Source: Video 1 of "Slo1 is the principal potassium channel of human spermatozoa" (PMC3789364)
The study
The authors record potassium currents from human and mouse sperm by patch clamp, test how pH, calcium, channel blockers and progesterone affect them, and ask which channel protein carries the current in human sperm. They also film live human sperm with and without a potassium channel blocker.

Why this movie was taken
It is the untreated control for a companion movie of sperm incubated in 100 nM charybdotoxin, a channel-blocking toxin. Purified live human sperm were plated on a coverslip in high saline (HS) solution, without toxin, and filmed within 3 h of sperm retrieval. Single panel, greyscale transmitted light, no fluorescent marker. The camera ran at 960 frames per second; the caption says playback is slowed five times. The real interval between the file's frames is not stated. The caption gives a scale bar of 5 mm (probably meant as µm), but none is visible in the two frames seen. A label at bottom left is cut off ("n ..."), so file identity rests on the caption and file number.

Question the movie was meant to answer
How do human sperm and their flagella move in control solution, as a baseline for comparison with blocker-treated sperm?

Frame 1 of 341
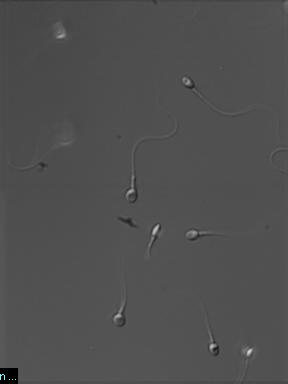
These are live human sperm, each a cell built to carry DNA: a compact head holds the nucleus, a midpiece packed with mitochondria lies behind it, and a long flagellum drives the cell. From other work, dynein motors slide the axoneme's microtubule doublets using ATP, and switching activity between its two sides bends the tail. Ion channels in the flagellar membrane tune that beat. Potassium leaving through K⁺ channels holds the membrane potential negative, while calcium entering through CatSper and changes in internal pH reshape the waveform. The study asks which channel carries the K⁺ current. These toxin-free cells give the baseline against which charybdotoxin's effect on movement can be judged.

About nine heads are spread singly, pointing in different directions. The central sperm has a nearly straight proximal tail and two opposing bends farther out, and the upper-right sperm has a similar S-shape, as expected if bends travel along a beating flagellum. Several other tails fade from view and two heads are blurred, so these cells probably extend out of the focal plane, some perhaps tethered to the glass by the head. One still cannot separate beating from a fixed curve, nor swimming from tethering.

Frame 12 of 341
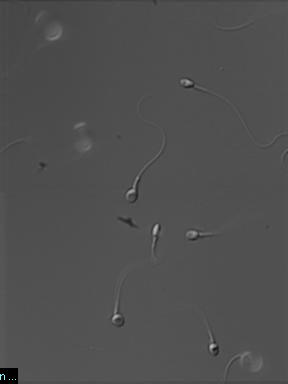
The sperm are actively beating: bends travel along their flagella toward the tip, which settles the earlier doubt about fixed curves. In the central cell, the leftward bend moves outward while an opposite, rightward bend grows behind it and follows. This fits dynein sliding switching from one side of the axoneme to the other, although the switch itself is not visible. The upper-right flagellum likewise passes its main bend distally.

In the lower cells the base of the tail swings to one side and returns, so this interval covers a large part of a beat cycle. Their in-focus heads rock but barely advance, so the glass probably holds them and the thrust goes into moving fluid. Longer observation should confirm this. The blurred heads shift and change from bright and narrow to rounder, probably tilting or rolling at a looser attachment. The toxin-free baseline is therefore motile, with beats out of step between cells.

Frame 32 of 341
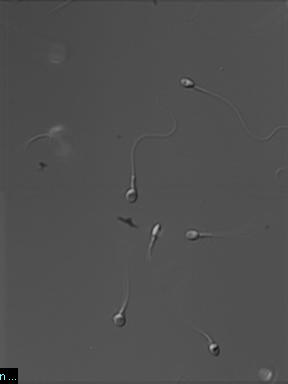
The sperm are repeating their beat, which shows sustained, rhythmic flagellar activity. The central flagellum sends its bends outward, forms the opposite base bend, and by frame 26 is back near its frame 12 shape; frame 32 likewise resembles frame 18. One cycle therefore takes about 14 file frames. The upper-right flagellum needs about 19, so these cells differ in beat rate, not only in phase. Dynein sliding probably alternates between sides of the axoneme, with each cell's ATP supply, calcium, pH or contact with the glass setting its own rate. Without the file's frame interval, none of this converts safely to hertz.

The in-focus heads return to the same places after a full cycle, which strengthens the case for tethering. The lower-right blurred sperm makes a much larger movement: its tail arches, the arch travels away from the head, and the head sinks out of focus and re-enters from the field edge by frame 32. It is probably loosely held rather than passively drifting. Near the left, a stretch of flagellum comes into focus beside blurred head outlines, probably as a cell beats and rolls out of plane.

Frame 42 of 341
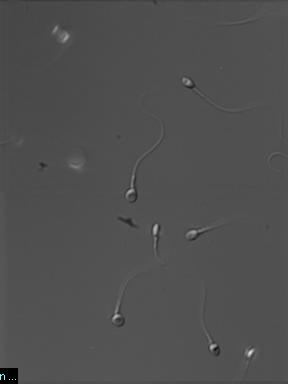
The sperm now separate by how firmly they are held: some beat against a fixed head, while others swing the whole cell about. The lower-right blurred head moves about two head lengths upward and inward, its tail appearing behind it, and the upper-left one shifts with a faint flagellum trailing. By frame 42, however, the lower-right head is back where it was at frame 1, in nearly the same posture, so it has completed a loop rather than swum onward. Its single deep tail bend passed outward once during that loop, which suggests one slow, wide beat taking a little over 40 file frames. These heads change between narrow-bright and round-dim, as a flattened head would if the cell rolled, though moving out of focus also enlarges and dims them. The left cell also shifts inward, its tail behind.

The in-focus heads stay put while bends still travel to their tails' ends. The upper-right flagellum has reversed its proximal curvature in 10 file frames, fitting a half-cycle of its roughly 19-frame beat. Because the glass restrains these cells, their lack of progress does not indicate weak motors. The control so far contains tethered beaters and loosely held, swinging cells, but no proven progressive swimmer.

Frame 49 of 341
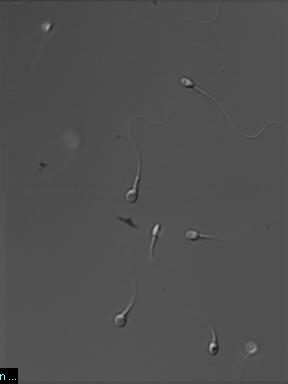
The flagella are launching new bends near the base and sharpening them as they travel outward, which is how the tail builds thrust toward its tip. In the upper-right sperm the proximal tail stays gently curved while the bend deepens farther out, with an opposite bend beyond it. Outer dense fibres, thickest near the head, probably stiffen that proximal region and thin distally, letting dynein-driven sliding curve the tail more there. The central sperm replaces its rightward bend with a leftward one in 7 file frames, half its 14-frame cycle.

The two lower in-focus heads rock as their tail bases swing over, a counter-turn at a held head. Meanwhile the blurred left and upper-left heads each move about one to two head lengths, tails trailing. The left one comes back close to its frame 1 position, and the upper-left one lies only about a head length from its own, so these are excursions around a spot rather than progress. The lower-right loose cell turns from narrow-bright to round and ring-like near the place it occupied around frame 7, repeating its earlier loop; rolling probably contributes, along with loss of focus.

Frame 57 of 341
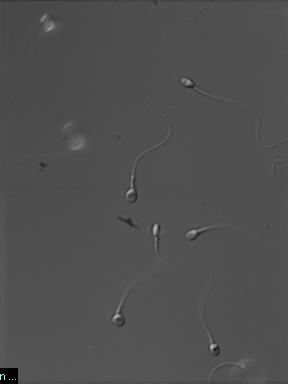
The anchored sperm are swinging through roughly half a beat, and at least two of them appear to beat partly out of the focal plane. In the lower-right in-focus cell, the base swings from one side to the other and the tail's single curve straightens, then becomes a shallow S. Much more of its flagellum sharpens along the way, as it does in the lower-left cell. The axoneme is therefore probably bending in three dimensions, although a tilt of the whole tail could look similar. In the central and upper-right cells, new basal bends follow the older ones outward, so the beat continues steadily.

The lower-right loose head swings back and defocuses as a deep arch forms in its tail and starts moving away from the head, repeating what it did in frames 7–16. This is again one slow, large beat of the whole cell. The left and upper-left heads advance little. Each now shows a second bright outline, with faint paired tails at the left. The lower-right head doubles in the same way at frames 53–57 although it has one tail, so an out-of-focus image of a single sperm explains the pairs better than a second cell.

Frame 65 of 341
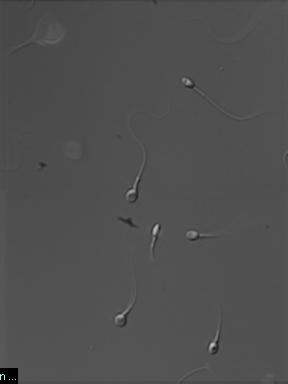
The anchored sperm are reversing their bends from the base outward. In the central cell the leftward bend moves to the distal tail while a rightward bend replaces it near the head, so the wave has advanced slightly more than half of its 14–15-frame cycle. The lower-right in-focus cell shows the order best: the tail base swings over first while the outer tail still leans the old way, then follows. This is expected if dynein-driven sliding switches near the base and the switch spreads distally, with the midpiece swinging rather stiffly. Its tail, and the lower-left one, also shorten in view, again suggesting out-of-plane bending.

At the left and upper left, each double outline resolves into one round, dim head. At the upper left the head swells out of focus while two faint tail branches join into one sharp tail farther out. One sperm, its head lifted out of the focal plane and its mid-tail crossing it, would look like this, so each site probably holds a single cell. Both barely progress, as expected of loosely held sperm.

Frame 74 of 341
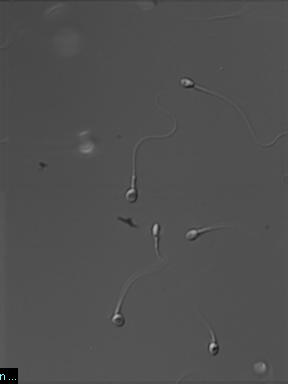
The anchored sperm are carrying their bends into the outer tail while a new opposite bend grows behind each one. In the central cell, the rightward bend travels distally and tightens as the proximal tail swings upright, about two-thirds of its cycle. The upper-right cell advances by roughly half of its slower cycle. Dynein is probably sliding doublets on opposite sides of the axoneme at different points along the tail at once, so each flagellum holds a travelling wave. The lower-right tail swings across to the other side and then fades distally, while more of the lower-left tail comes into view, again suggesting out-of-plane beating.

The lower-right loose sperm re-enters the field head first after its arched tail has passed out of view, about 43 file frames after it last did so. This looks like the return stroke of one slow cycle, not a new arrival. The left blurred head moves inward about one head length. The separate outlines at the left and upper left are probably defocus double images, since only a single tail is ever sharp at each place.

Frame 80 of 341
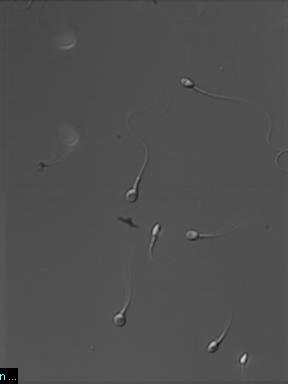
The anchored sperm are moving through about another half-beat. The central cell passes its leftward-bulging bend outward while an opposite bend grows behind it in 6 file frames, consistent with a cycle of 14–15. The upper-right cell carries its main bend outward as the proximal tail starts to curve the other way. The lower-right anchored tail swings across, and its average direction has turned clockwise by about 40° since frame 1, so this cell is slowly swivelling on its held head. Tethered human sperm are known to revolve about their attachment when the beat is not mirror-symmetric (PMC5680276).

The lower-right loose head moves inward by more than a head length while changing from round and dim to narrow and bright, with a short tail behind it. It did the same near frames 35–38, along almost the same path, so this is a repeated swing rather than free swimming; the head also comes nearer focus, and probably rolls edge-on.

The left head retreats outward and dims as a single tail appears toward the edge, so its inward shift was probably a wobble. Its second outline fades into the head, again favouring one cell. The upper-left head stays put while the outline beyond it fades separately.

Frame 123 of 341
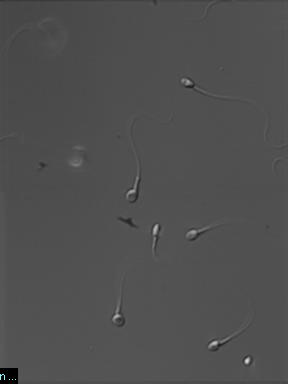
The anchored sperm hold steady rhythms, so in toxin-free saline their axonemes keep converting ATP into regular dynein-driven bending. The central cell completes nearly three cycles here, about 14–15 file frames each. The lower-right anchored cell beats nearly as fast, the lower-left one slightly more slowly at 15–16, and the upper-right one completes about two cycles of 21. The narrow-headed sperm facing the lower-left cell keeps pace with it, always swinging about 3 frames earlier. Their tails approach each other, so fluid forces or contact may couple them. The lower-right anchored cell also swivels, its average tail direction turning clockwise by roughly 35° about a fixed head.

The lower-right loose head advances until about frame 92, then backs away and defocuses as its tail arcs and the arc travels outward; by frame 123 the head has come back near its frame 80 position. This is the third passage through the same 43-frame sequence, so one loosely held cell is making slow, wide beats. The left head keeps rolling while shifting about 1.5 head lengths, largely sideways to its tail, and the upper-left one moves outward, blurring further, probably leaving the focal plane.

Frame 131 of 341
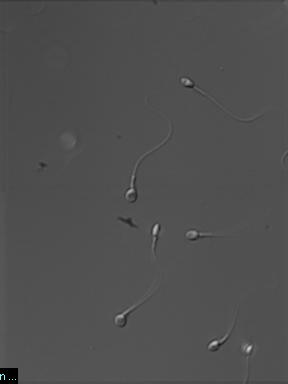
The anchored sperm are passing reversed bends outward, and the lower-right one shows that its base does not wait for the tail to finish. Its base swings steeper while the outer tail still leans over, the outer tail then follows, and by frame 131 the base is already turning back, curving the tail upward. Dynein sliding has probably switched twice near the head in about 8 file frames, although contact with the glass also shapes the base swing. The lower-left cell likewise swings its base first. The central and upper-right cells reverse their main curvature, fitting their earlier rhythms.

The lower-right unanchored head advances about one head length, and a trailing tail appears as it brightens, narrows and then breaks into a flickering outline. This repeats its earlier advance along much the same path, so one loosely held, rolling cell looks likelier, though a second swimmer remains possible. The left head moves away with a faint tail behind it and dims, and the upper-left cell nearly vanishes, so both are probably leaving the focal plane.

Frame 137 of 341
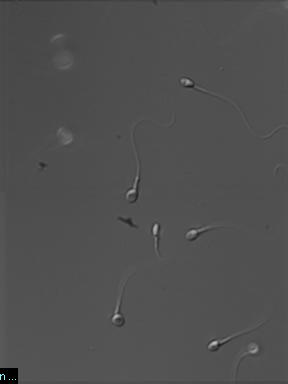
The anchored sperm show how a reversal at the base becomes a wave. The lower-left cell swings its base upright while its outer tail still leans the old way, and the lower-right anchored cell drops its base first, its upturned outer tail straightening afterwards. Elastic bending and fluid drag probably delay the distal tail as the dynein switch spreads outward. The central cell sends its leftward bulge outward and starts an opposite curve near the head, and the upper-right cell pushes its main bend toward the tip.

The lower-right unanchored sperm stops advancing: its head turns from narrow-bright to a dim ring while its tail arches. This repeats its earlier sequence and favours a loosely held, rolling cell. The left and upper-left heads brighten again, the latter with a separate crescent beyond it, so my view that they were leaving the focal plane was premature; they probably tilt or bob through it. A curling tail at the right edge probably belongs to a sperm outside the field.

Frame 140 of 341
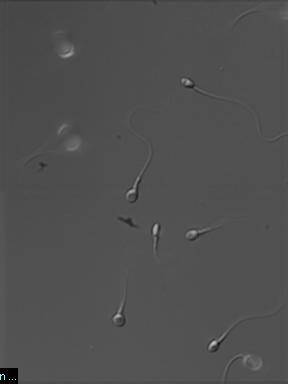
The lower-right anchored sperm turns its base swing into an outward-travelling wave. Its proximal tail steepens first, and within 3 file frames the outer tail lags into a shallow S, with far more of its length sharp, so the flagellum has probably come round into the focal plane. The central cell builds a rightward curve near the head while its leftward bend moves outward and the tip fades, and the upper-right cell pushes its main bend farther along. Each step fits a fraction of their earlier cycles, so the beat rates appear unchanged.

At the left, the two outlines separate and a faint tail leads toward each, but the two branches join into one tail that is sharp farther out. A single sperm whose head and neck have left the focal plane would be doubled in just this way, head and near tail alike, so one cell remains the better reading. The lower-right loose head backs off about a head length and swells into a dim, defocused ring as its tail arches, again suggesting a wide swing on a loose hold. Another tail enters at the upper-right edge.

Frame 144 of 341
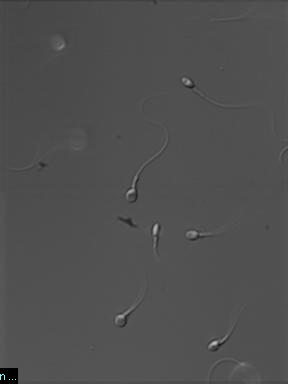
The anchored flagella are carrying sharp bends outward, and where a bend is steepest the tail often leaves the focal plane. In the central cell the rightward bend moves outward and tightens, pushing the leftward bend into the outer tail, which again fits its roughly 14–15-frame cycle. In the upper-right cell the proximal tail becomes one smooth curve while the main bend passes distally, fading as it turns. The hook at the field edge is not this cell's outer tail: it has been reappearing about every 13 file frames, against the cell's 21, so it belongs to another beating sperm outside the field.

The lower-left tail leans over from its base while its outer part stays more upright, again showing distal lag. The lower-right anchored tail steepens and loses much of its visible length, probably by bending or tilting out of plane.

At the left, one outline fades before the other and a single sharp tail remains, its faint branches confined to the defocused part near the head, as expected of one cell. The lower-right loose head backs off further and dims under an arch that is moving down its tail, the outgoing half of its slow swing.

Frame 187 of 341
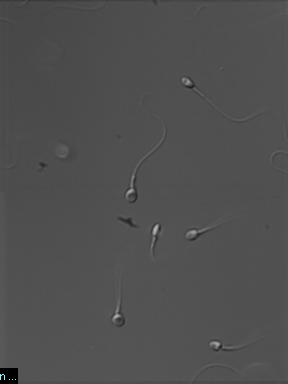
The anchored sperm keep their own rhythms, with one pair as the exception. The central cell passes through three cycles in 43 file frames, about 14 per beat, and the upper-right cell about two of roughly 21. When the central tail returns to its starting shape, both lower anchored tails have slipped to another phase: by frame 187 the lower-left one stands upright instead of leaning. Each axoneme therefore mostly sets its own pace, probably from internal ATP, calcium and pH. The narrow-headed sperm whose tail approaches the lower-left tail nevertheless keeps a constant 3–4-frame lead over it. Flagella coupled only through fluid can lock in this way when close together (PMC4113993), though contact between these tails is possible too.

The lower-right anchored sperm swivels another 40° or so clockwise about its fixed head, so its tail now points sideways. The lower-right loose head again advances narrow and bright, becomes a ring by frame 180, then withdraws under an arched tail, a repeat about 43 frames after the last. The left head wanders around one spot with one sharp tail, as expected of a single cell. The upper-left head shifts outward and nearly vanishes, probably leaving the focal plane.

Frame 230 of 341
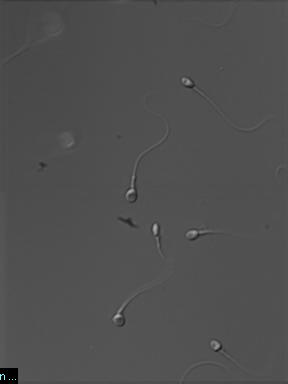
The anchored sperm hold steady but slightly different beat rates, and the lower-left cell shows a small, measurable lag. The central flagellum completes three cycles in 43 file frames (about 14 each) and the upper-right one about two (about 21). Each time the central tail regains its shape, the lower-left tail is at an earlier stage: upright, then upright with its outer part still leaning, and finally leaning from the base. Its beat takes about 16 frames. Its narrow-headed neighbour keeps the same pace at a nearly fixed offset, so those two stay locked while both slip against the central cell. Internal ATP, calcium, pH or contact with the glass could set the differences between the unlocked cells.

The lower-right anchored sperm swivels a further 20° clockwise, more slowly than before, so its tail now slants downward. The lower-right loose head again advances, flashes narrow and bright, rounds and withdraws beneath an arched tail, one more turn of its 43-frame cycle.

The upper-left head returns and shifts about two head lengths, ending dim but with a clear tail, so it had probably moved through focus. The left head wanders and briefly splits into a crescent and dim disc, but one sharp tail leads to the pair, so this is probably one defocused cell.

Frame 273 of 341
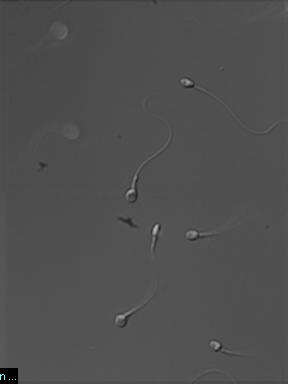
The anchored sperm still beat steadily, so nothing suggests fatigue in this toxin-free control. The central flagellum again completes three cycles in 43 file frames, and the upper-right one two, with wider base swings near the end. The lower-left tail falls further behind the central one: its base now leans while the outer part still bends upward. The narrow-headed neighbour falls behind with it, so that pair remains locked. The lower-right anchored tail, beating every 12–13 frames, gains nearly half a cycle on the central cell. Most axonemes therefore set their own dynein rhythm, and coupling shows clearly only between the two tails that approach each other. The lower-right cell's swivel has slowed to about 10° over this interval.

The left and upper-left heads nearly vanish, flash narrow and bright with double outlines, then both become single round discs. Since the anchored heads stay sharp, these cells probably roll and bob, rather than the microscope refocusing. One tail is visible behind each, favouring one flattened cell at each site. Neither makes lasting progress. The lower-right loose head advances and withdraws again, turning back nearer the field edge than before and leaving an arched tail, as expected from a loose hold.

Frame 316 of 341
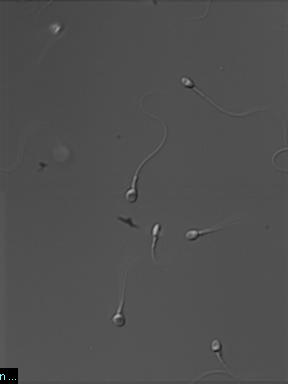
The anchored sperm keep beating, but the upper-right one stretches a single beat. The central cell again completes three cycles in 43 file frames, whereas the upper-right flagellum falls short of two. One of its beats lasts about 27 frames, with an unusually wide base swing, and the next returns to about 20. A passing change in calcium, pH, ATP supply or contact with the glass could do this, but none is measured. Against the central cell, the lower-left one loses about half a beat and the lower-right anchored one gains a third or more. The narrow-headed sperm still moves in step with the lower-left cell, so independence is the rule but not universal. The lower-right anchored cell swivels another 15° clockwise.

The left and upper-left heads take turns: one flashes bright and doubled while the other is a dim disc, then they swap. A focus shift common to both cannot easily explain this, so each cell is probably rolling or bobbing by itself. The left tail changes direction around a wandering head, without lasting progress. The lower-right loose sperm again advances and withdraws, leaving an arched tail about 43 frames after the last, which supports a slow, repeated swing.

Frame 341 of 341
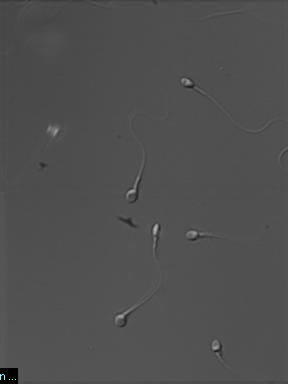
The anchored sperm end the movie still beating without visible fatigue, but the pace drifts. The central flagellum repeats its frame 316, 320 and 324 shapes about 17 file frames later, so its last beat is slower than its usual 14–15. The lower-left cell and its narrow-headed partner lengthen together to 17–18 and remain in step, while the lower-right anchored cell still reaches its widest lean every 13 or so. The upper-right cell beats every 19–22. Calcium, pH, ATP supply or glass contact could shift the pace, but none is measured. The lower-right anchored tail, which pointed upward at the start, now points downward, after a one-way swivel of about 180° around a head that stayed in place.

The left head curves around, then moves about two head lengths after frame 329. It flashes narrow and doubled at frames 329 and 341, round between, as expected of a flattened head rolling. The upper-left head swells and fades, probably leaving focus. The lower-right loose tail disappears beyond the field edge.

The toxin-free baseline is therefore sustained beating, independent in most cells but locked in one close pair, with rolling and slow swinging where cells are loose; no sperm shows sustained progressive swimming.

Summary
Dynein-driven sliding of axonemal microtubules, known from other work, bends the human sperm flagellum. Potassium, calcium and internal pH are known to tune the beat, but none is measured here. Times are file frames, because the real interval is not stated. Six sperm stay in focus with heads held, probably by the glass, so their thrust mainly moves fluid. Bends travel toward the tip, and frames 131–140 show the base reversing first and the outer tail lagging. The central cell beats every 14–15 frames, with one beat of 17 at the end; the upper-right cell takes about 21 (18–27) and the lower-right anchored cell about 13. Most cells slip freely against one another. The lower-left sperm and the narrow-headed one facing it, whose tails approach, both take 16 frames and keep a fixed offset for about 20 beats; the right-hand cell beats at the same rate, but its locking is less certain. The lower-right anchored sperm turns clockwise through about 180° around its fixed head. Beating lasts to frame 341 without visible fatigue. Three loosely held or unanchored sperm wander, roll and bob within a few head lengths. The lower-right one repeats the same swing about every 43 frames, one deep bend passing down its tail each time.

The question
The movie answers this partly. In toxin-free solution, anchored sperm sustain rhythmic beating with bends travelling toward the tip. Frames 1, 57, 123, 187 and 341 show the central tail in different bends around a fixed head. Loose cells roll or tilt and shift position, but no progressive swimming is shown. The field holds few cells, several tails leave focus, and the missing frame interval and visible scale bar prevent reliable frequencies or speeds. If every camera frame had been kept, the central cell would beat at about 66 Hz, well above the roughly 20 Hz reported for tethered human sperm (PMC5680276), so the file probably does not hold the full camera rate. As a control, it cannot alone show what charybdotoxin changes or which channel matters. The companion movie appears to show the same anchored sperm, all displaced by one small shift, so the comparison can be made cell by cell.

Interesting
1. Two neighbouring anchored sperm stay phase-locked while other neighbours slip. Flagella can synchronise through fluid alone when close (PMC4113993), but touching tails could also do it. I am confident of the locking, not of its cause. Moving one cell away with a micropipette, or raising viscosity, would test it.

2. The lower-right anchored sperm swivels one way, fastest between frames 80 and 187 and slowly afterwards. Tethered human sperm do this when a second harmonic makes the beat asymmetric (PMC5680276), so its asymmetry may have declined; changing adhesion is an alternative. Tracing the tail's curvature in every frame and comparing harmonic strength with turning rate could separate them.

3. The lower-right loose sperm makes one slow, wide beat for about every three of its neighbours'. It may be held farther back along its tail, or its calcium or pH may differ. Its tail runs out of the field, so the hold is unseen. A wider, three-dimensional recording with a calcium dye would help, and would also measure the rolling of the loose heads, which here is mixed with loss of focus.

